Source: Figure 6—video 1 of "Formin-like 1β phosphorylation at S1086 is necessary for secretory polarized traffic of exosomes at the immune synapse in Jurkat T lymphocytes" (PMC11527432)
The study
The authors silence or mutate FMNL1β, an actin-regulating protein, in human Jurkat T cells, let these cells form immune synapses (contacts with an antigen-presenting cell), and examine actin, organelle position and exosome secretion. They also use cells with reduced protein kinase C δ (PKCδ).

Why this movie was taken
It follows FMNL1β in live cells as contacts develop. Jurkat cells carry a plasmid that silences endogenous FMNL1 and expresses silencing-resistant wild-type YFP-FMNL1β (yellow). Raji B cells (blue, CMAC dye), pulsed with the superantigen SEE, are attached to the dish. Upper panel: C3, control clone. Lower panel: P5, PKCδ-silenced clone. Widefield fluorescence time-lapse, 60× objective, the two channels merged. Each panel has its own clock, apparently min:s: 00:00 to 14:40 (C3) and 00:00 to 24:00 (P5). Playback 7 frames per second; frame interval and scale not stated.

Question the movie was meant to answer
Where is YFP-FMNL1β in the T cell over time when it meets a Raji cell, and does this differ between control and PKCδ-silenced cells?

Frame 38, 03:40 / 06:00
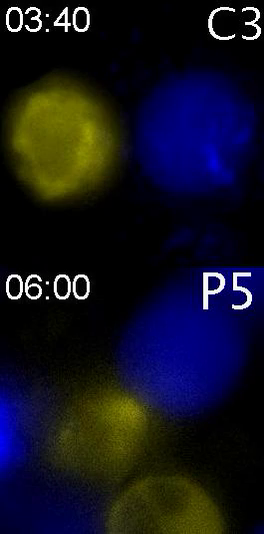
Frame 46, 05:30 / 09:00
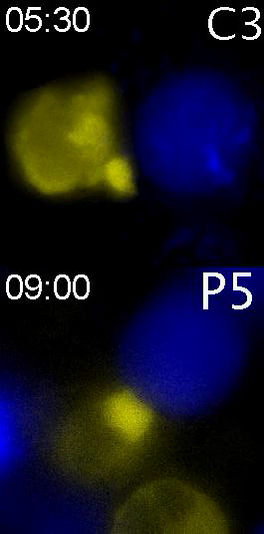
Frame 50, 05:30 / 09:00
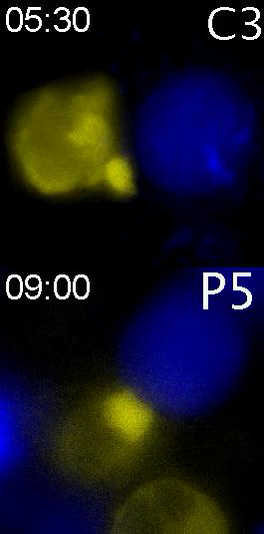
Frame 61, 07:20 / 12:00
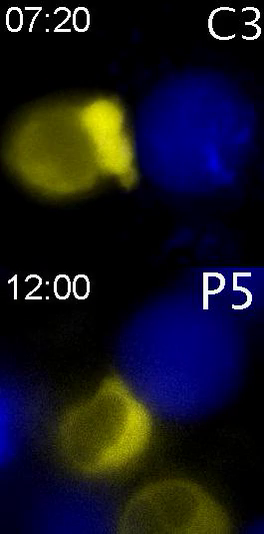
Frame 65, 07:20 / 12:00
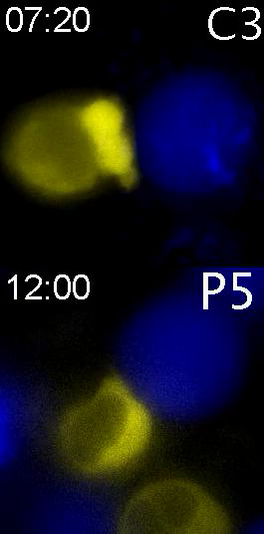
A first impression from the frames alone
Two separate FMNL1β pools, one beside the nucleus and one in a necked protrusion, are replaced by a single dense front band. Seen: at 05:30 FMNL1β forms a patch on the Raji-facing side of the dim, probably nuclear region and a bright bulb in a corner protrusion, with a dimmer neck between them. By 07:20 one band with a sharp inner border spans most of the front and is among the brightest signals in the movie. The remaining small tip is dimmer than the band. Known: in other T-cell work FMNL1 is reported near the centrosome as well as at actin structures. Inference: a centrosomal or cytoplasmic pool and a protrusion pool may have merged as the cell polarised, so FMNL1β could reach the front by two routes. The dim tip suggests that the formin builds up behind the leading tip rather than at it. Displaced cytoplasm or a thick front lobe could give much of this, and the merger itself falls between two time points.

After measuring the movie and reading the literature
Formin patches give way to one front band
In one T cell, two bright patches of the actin regulator FMNL1β on the side facing a target cell were replaced 110 seconds later by one brighter band, but nothing was filmed in between, the patches hold too little excess signal to account for the band alone, and equally bright lobes form elsewhere on the same cell.

The tests that would decide cause could not be run: there is no inert fluorophore in the live cell, no centrosome marker, no depth sectioning and no image in the 110 s between the two views. What follows is one transition in one cell.

The pattern is there. At 05:30 the control T cell has a broad patch of YFP-FMNL1β beside its dim, probably nuclear region and a separate bright bulb in a corner protrusion (peaks 161 and 188, saddle 112). At 07:20 a single band of 199-229 covers most of the front. Noise and clipping do not explain it.

The proposed merger of two stores is not supported. Excess Raji-side signal rises about threefold (1.8-4.4x over thresholds), so the patches alone are too small a source unless signal came from outside the focal plane. Nor are patches special to this moment: this cell has separate peaks at 7 of 9 time points, and of three Raji-facing examples with a following image only one precedes a bright band. The same step is absent in 0 of 3 other cells with it, that is, none of the three shows it; one mutant cell has two flank peaks at 1 of 8 times. Sampling every 2-3 min could miss a brief stage.

Cytoplasm-rich lobes may supply much of the contrast. At equal distances from the outline, the band (90/168/196) resembles a lobe on the far side at 00:00 (91/139/192) and a corner at 14:40 (93/165/194). Against this, the front itself brightens about 1.5-1.8x from 05:30 to 07:20 at equal outline distance, so real recruitment or added depth is needed. Confocal images of fixed synapses do show FMNL1 with F-actin. The dim tip is undecided: equal to the band per unit width but dimmer at equal outline distance.

The paper prints both frames, marks the band and plots its peak, calling it transient relocation of initially cytosolic protein. It does not discuss the two patches in the passages read. In fixed cells, broad cytoplasmic masses of YFP-FMNL1β are far larger than the pericentrin dot. The nearest other paper opened, a review, already places FMNL1 at the MTOC and at the synapse. What is left as new is one unexplained still image.

Verdict: a real change whose main part is published; the two-route idea is untested and unlikely here. Rapid confocal imaging with an inert fluorophore and photoconversion would settle it.

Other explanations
1. Merger of a centrosomal pool and a protrusion pool, about 6%. Needed tests (centrosome marker, photoconversion, faster imaging) cannot be run. For: both patches are on the Raji side before the band (1 of 1). Against: too little excess signal to be the sole source; 0 of 3 other cells; only 1 of 3 Raji-facing multi-peak time points in C3 is followed by a bright band; the patch is roughly 3-4 µm across (scale inferred), large for a centrosome.

2. Mainly specific recruitment to the synapse, little thickness, about 25%. For: front brightens at equal edge distance; confocal anti-FMNL1 and F-actin colocalise in Fig. 6B, supp 1 and supp 4. Against: lobes away from the contact are nearly as bright; inert YFP in one fixed cell in Fig. 8B has interface levels comparable to the formin.

3. Focus or display artefact, about 4%. For: single plane, focus lost at other times. Against: sharpness, Raji image and clipping checks at these two points.

4. FMNL1β builds up behind the tip: undecided. Equal per unit width, dimmer at equal edge distance; no thickness data.

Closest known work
PMC11527432 (source, opened): same cell and frames; the band is marked and quantified. Left over: a description of two patches one time point earlier, n=1.

PMC3708132 (review, opened), nearest other paper: FMNL1 at the plasma membrane, along microtubules and at the MTOC in resting T cells, with a large pool with F-actin at the synapse. Same two places; no transfer shown in the passages read.

PMC7890359 (review, passages read): FMNL1β cytosolic before the synapse, at the synapse after.

PMC11486666 and PMC7308091 (passages read): FMNL1 near the nucleus or at the rear of migrating T cells; no synapse.

PMC11378572 (abstract only): FMNL1 in cortical actin waves in mast cells.

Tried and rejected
Noise or compression: rejected. Clipping: rejected. Defocus between the two points: no evidence. Unusually sharp inner border: rejected. My earlier claim that the tip's dimness is explained by thinness: withdrawn, since a second measure disagrees. The width measure is also not uniform: patch and neck give 2.2-2.3 and nucleus 0.9-1.0 per unit width against 3.7-4.1 for bulb and band, so I rely on matched edge distance instead. Component counts vary with threshold and the 1.35x level adds fragments in mutant cells, so peaks with a 15% dip were used; this finds the known 05:30 pair. GFP-CD63 as control: rejected.

